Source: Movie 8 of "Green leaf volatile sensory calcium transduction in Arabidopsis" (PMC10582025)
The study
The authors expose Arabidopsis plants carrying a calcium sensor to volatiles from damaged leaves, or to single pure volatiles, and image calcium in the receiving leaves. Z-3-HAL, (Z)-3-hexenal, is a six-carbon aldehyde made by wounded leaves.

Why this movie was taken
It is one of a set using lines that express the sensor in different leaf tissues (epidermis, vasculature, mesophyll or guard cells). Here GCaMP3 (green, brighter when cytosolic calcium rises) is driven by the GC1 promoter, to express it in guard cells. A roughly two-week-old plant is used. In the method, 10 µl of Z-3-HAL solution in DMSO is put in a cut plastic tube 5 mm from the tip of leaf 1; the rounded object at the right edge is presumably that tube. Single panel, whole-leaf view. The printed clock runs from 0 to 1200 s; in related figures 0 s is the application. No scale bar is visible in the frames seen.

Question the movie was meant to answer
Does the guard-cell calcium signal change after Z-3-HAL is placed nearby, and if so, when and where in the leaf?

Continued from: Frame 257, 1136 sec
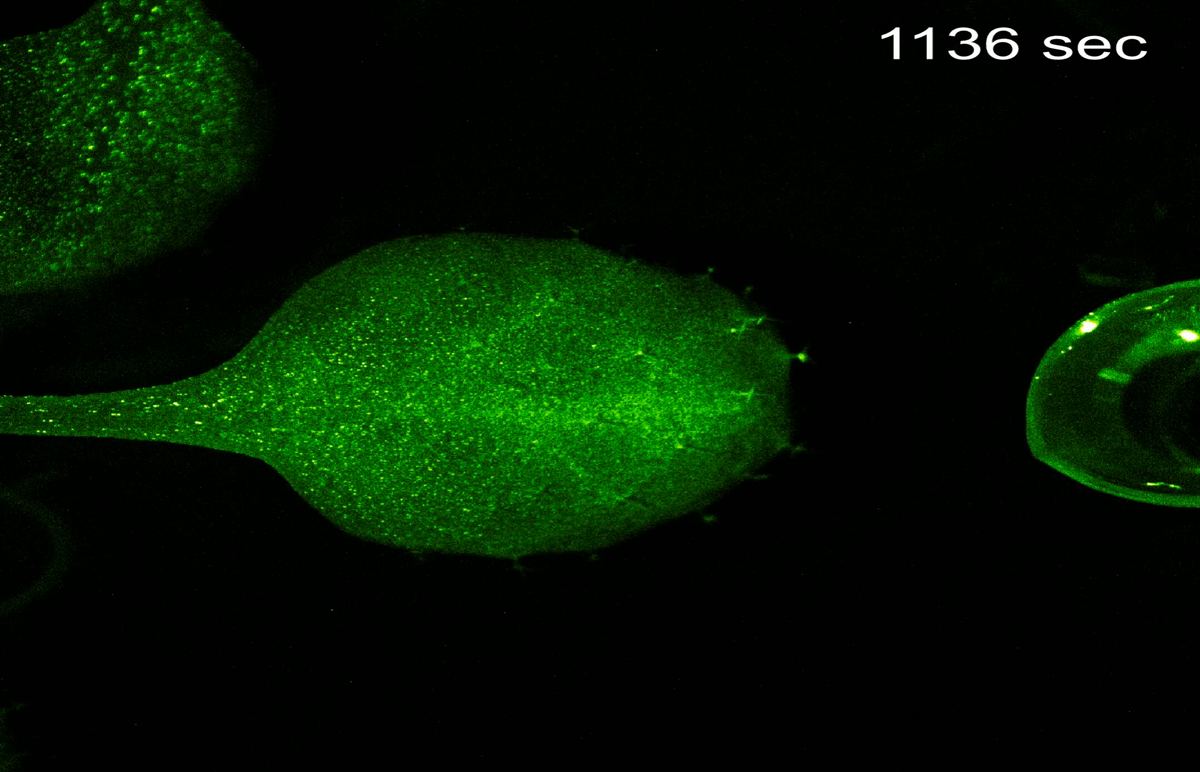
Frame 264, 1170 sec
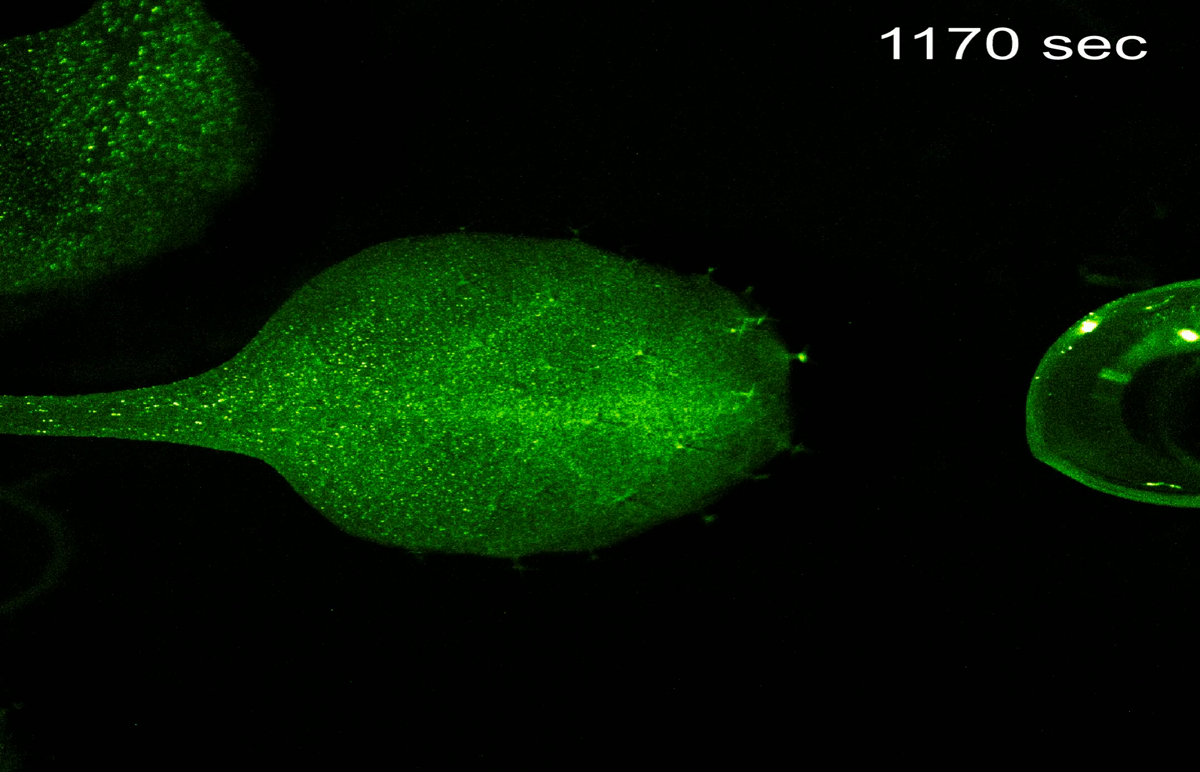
Guard cells do not visibly change state over these 34 s. The same GCaMP3 points persist through the petiole, basal blade and neighbouring leaf, and any further calcium clearance is too slow to see here. The diffuse signal over the blade creeps up by about two per cent, continuing its slow build-up.

The faint side branches of the distal midrib signal keep the same paths from frame to frame, which supports real, probably vein-associated, tissue organisation over noise. A travelling vascular calcium wave would probably have shifted along them, so a lasting tissue change fits better.

Nearly 20 minutes after the presumed application, basal stomata have lost well over half of their peak rise above the surrounding tissue but, on average, still stand out more than at the start. Guard cells there have probably cleared most of the added calcium without quite restoring rest, although the brighter, grainier background makes the remaining difference uncertain.

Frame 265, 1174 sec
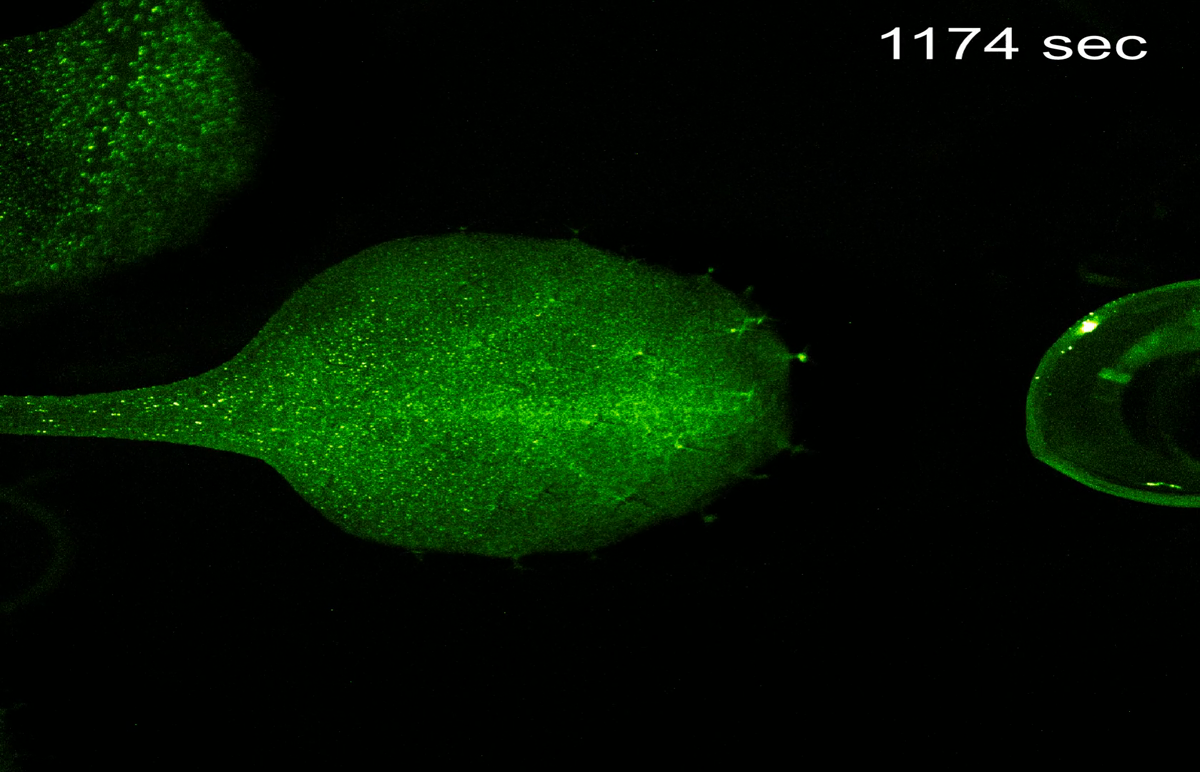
Guard cells in the petiole, basal blade and neighbouring leaf do not visibly change their calcium state over these 4 s. The exposed leaf dims abruptly by about a tenth and the neighbouring leaf by less, but the tube dims most and loses a bright glint in the same frame. A fall shared with an object that holds no sensor is a change in lighting, not synchronous calcium clearance.

The same GCaMP3 points persist, and the signal along the distal midrib keeps its faint side branches. This tells us only that no rapid calcium event is evident; the slow clearance in guard cells and the slow diffuse build-up could both be continuing unseen. The loss of the glint says nothing about the liquid or about Z-3-hexenal release.

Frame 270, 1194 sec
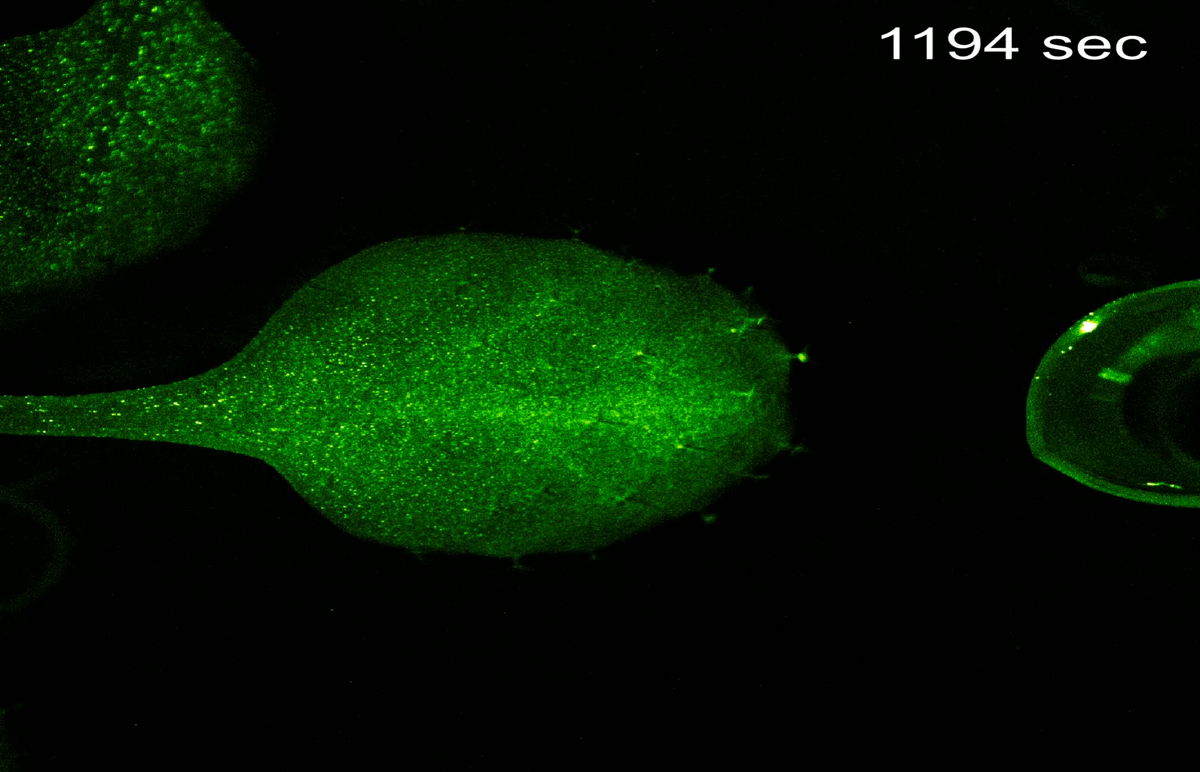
Guard cells in the petiole, basal blade and neighbouring leaf hold their calcium state over these 20 s, and the tissue along the distal midrib keeps its diffuse signal and faint side branches. Leaf and tube brighten together to 1182 s and dim together again by 1186 s, with the tube's glint coming and going in step, so the lighting is fluctuating and no calcium event begins as the recording nears its end.

Behind this flicker the guard-cell response is far into recovery on the exposed blade: points rose from tip to base within about four minutes and have since lost well over half of that rise, with basal calcium probably still slightly above rest. The neighbouring leaf, which responded last, keeps more of its rise. A control with DMSO alone would show how much of this is due to Z-3-hexenal, and a sensor-free leaf exposed to it would show whether the diffuse signal is autofluorescence.

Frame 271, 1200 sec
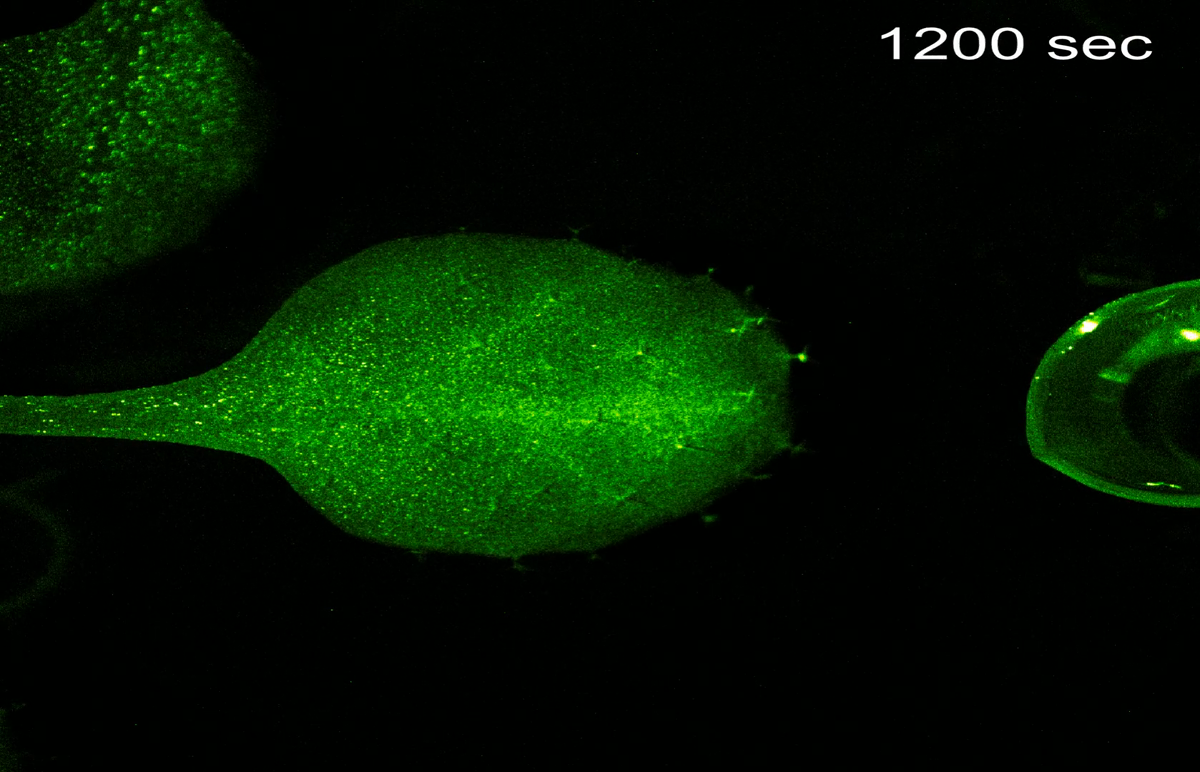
Guard cells in the petiole, basal blade and neighbouring leaf do not visibly change their calcium state over these last 6 s. The exposed leaf brightens by a tenth or more, but so does the tube, so the lighting has returned and there is no late calcium rise. Compared with 1170 s, under similar light, the diffuse signal over the blade is a little stronger, so that process is still under way at the end.

The recording answers when and where guard-cell calcium first rises: at the exposed tip after about a minute, then toward the base, petiole and neighbouring leaf. It answers duration only partly. Points on the exposed blade have lost well over half of their peak rise by the end, and those on the neighbouring leaf about a third to a half, but the growing diffuse signal prevents a firm reading of the distal cells. Whether all return to rest, which would suggest reversible signalling more than lasting aldehyde damage, would need longer imaging, ideally after removing the source.

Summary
Guard cells use cytosolic calcium to turn outside signals into stomatal movement, and GCaMP3 reports that calcium here. At 0 s the guard-cell signal was low, especially at the tip facing the tube. Guard cells at the tip brightened first, faintly from about 48 to 57 s and distinctly by 75 to 89 s. Recruitment reached half of its rise in mid-blade by about 183 s and at the base by about 228 s, very roughly 0.08 mm/s. Petiole and neighbouring-leaf guard cells began to join at about 245 to 281 s, and the neighbour was strongly active by 392 to 418 s. This order fits Z-3-hexenal reaching an effective dose progressively through the air. Recovery followed a similar order: points near the tip were already fading before 315 s, the base after about 315 s, the petiole from about 580 s, and the neighbour clearly only in the last few minutes. By 1200 s guard cells on the exposed blade had lost well over half of their peak rise, probably as removal overtook calcium entry or release. From about 330 s, a separate diffuse signal built up, first and most around the distal midrib, then over the whole blade, and trichomes brightened with it. It was still rising at the end and is probably not guard-cell calcium. Stomatal pores were not resolved, so closure was not observed.

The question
Guard-cell calcium very probably rises after Z-3-hexenal is placed nearby. The movie answers when and where it starts fairly clearly, but cause and duration only partly. The frames from 48 to 107 s show onset at the tip, and those from 133 to 257 s show spread to the base. Comparing 0 with 315 s shows the blade-wide rise within a nearly fixed outline; 343 to 467 s shows the later neighbouring-leaf response. The frames at 990 and 1200 s show incomplete basal recovery, while the diffuse signal hides many distal stomata. Abrupt steps in the first 12 s, at 485 to 523 s and from 1174 s onward are shared with the tube and are lighting changes. No solvent control appears in this movie, and 0 s is presumed to be application, so attribution to Z-3-hexenal and the exact delay remain provisional.

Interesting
1. Tissue between the stomata gains a lasting diffuse signal from about 330 s, strongest around the distal midrib and later with vein-like branches. Companion recordings with a vascular or an epidermal sensor develop a similar slow signal in the distal blade, so aldehyde-induced autofluorescence is my preferred explanation, with moderate confidence. Calcium in cells with weak sensor expression is not excluded, because GC1 lines occasionally show some epidermal signal (PMC2323621). Sensor-free leaves, spectral imaging and a calcium-insensitive GFP driven by GC1 would help separate these.

2. Trichomes at the margin and on the distal blade become visible, clearly so at 990 and 1200 s. I am confident that they brighten, because they project from the edge and some are branched. They also brighten in the vascular-sensor recording, where they should carry little sensor, which favours autofluorescence. Imaging of sensor-free plants and of the trichomeless *gl1* mutant would test this.

3. Neighbouring-leaf guard cells respond minutes after the exposed leaf. Airborne spread is my preferred explanation, with fairly high confidence: in the companion recording where one leaf was walled off and exposed, the other leaves stayed flat. Petiole guard cells brighten over an overlapping period, so this movie alone cannot exclude a signal through the plant. Shielding the neighbour from the air in this guard-cell line would test it directly.

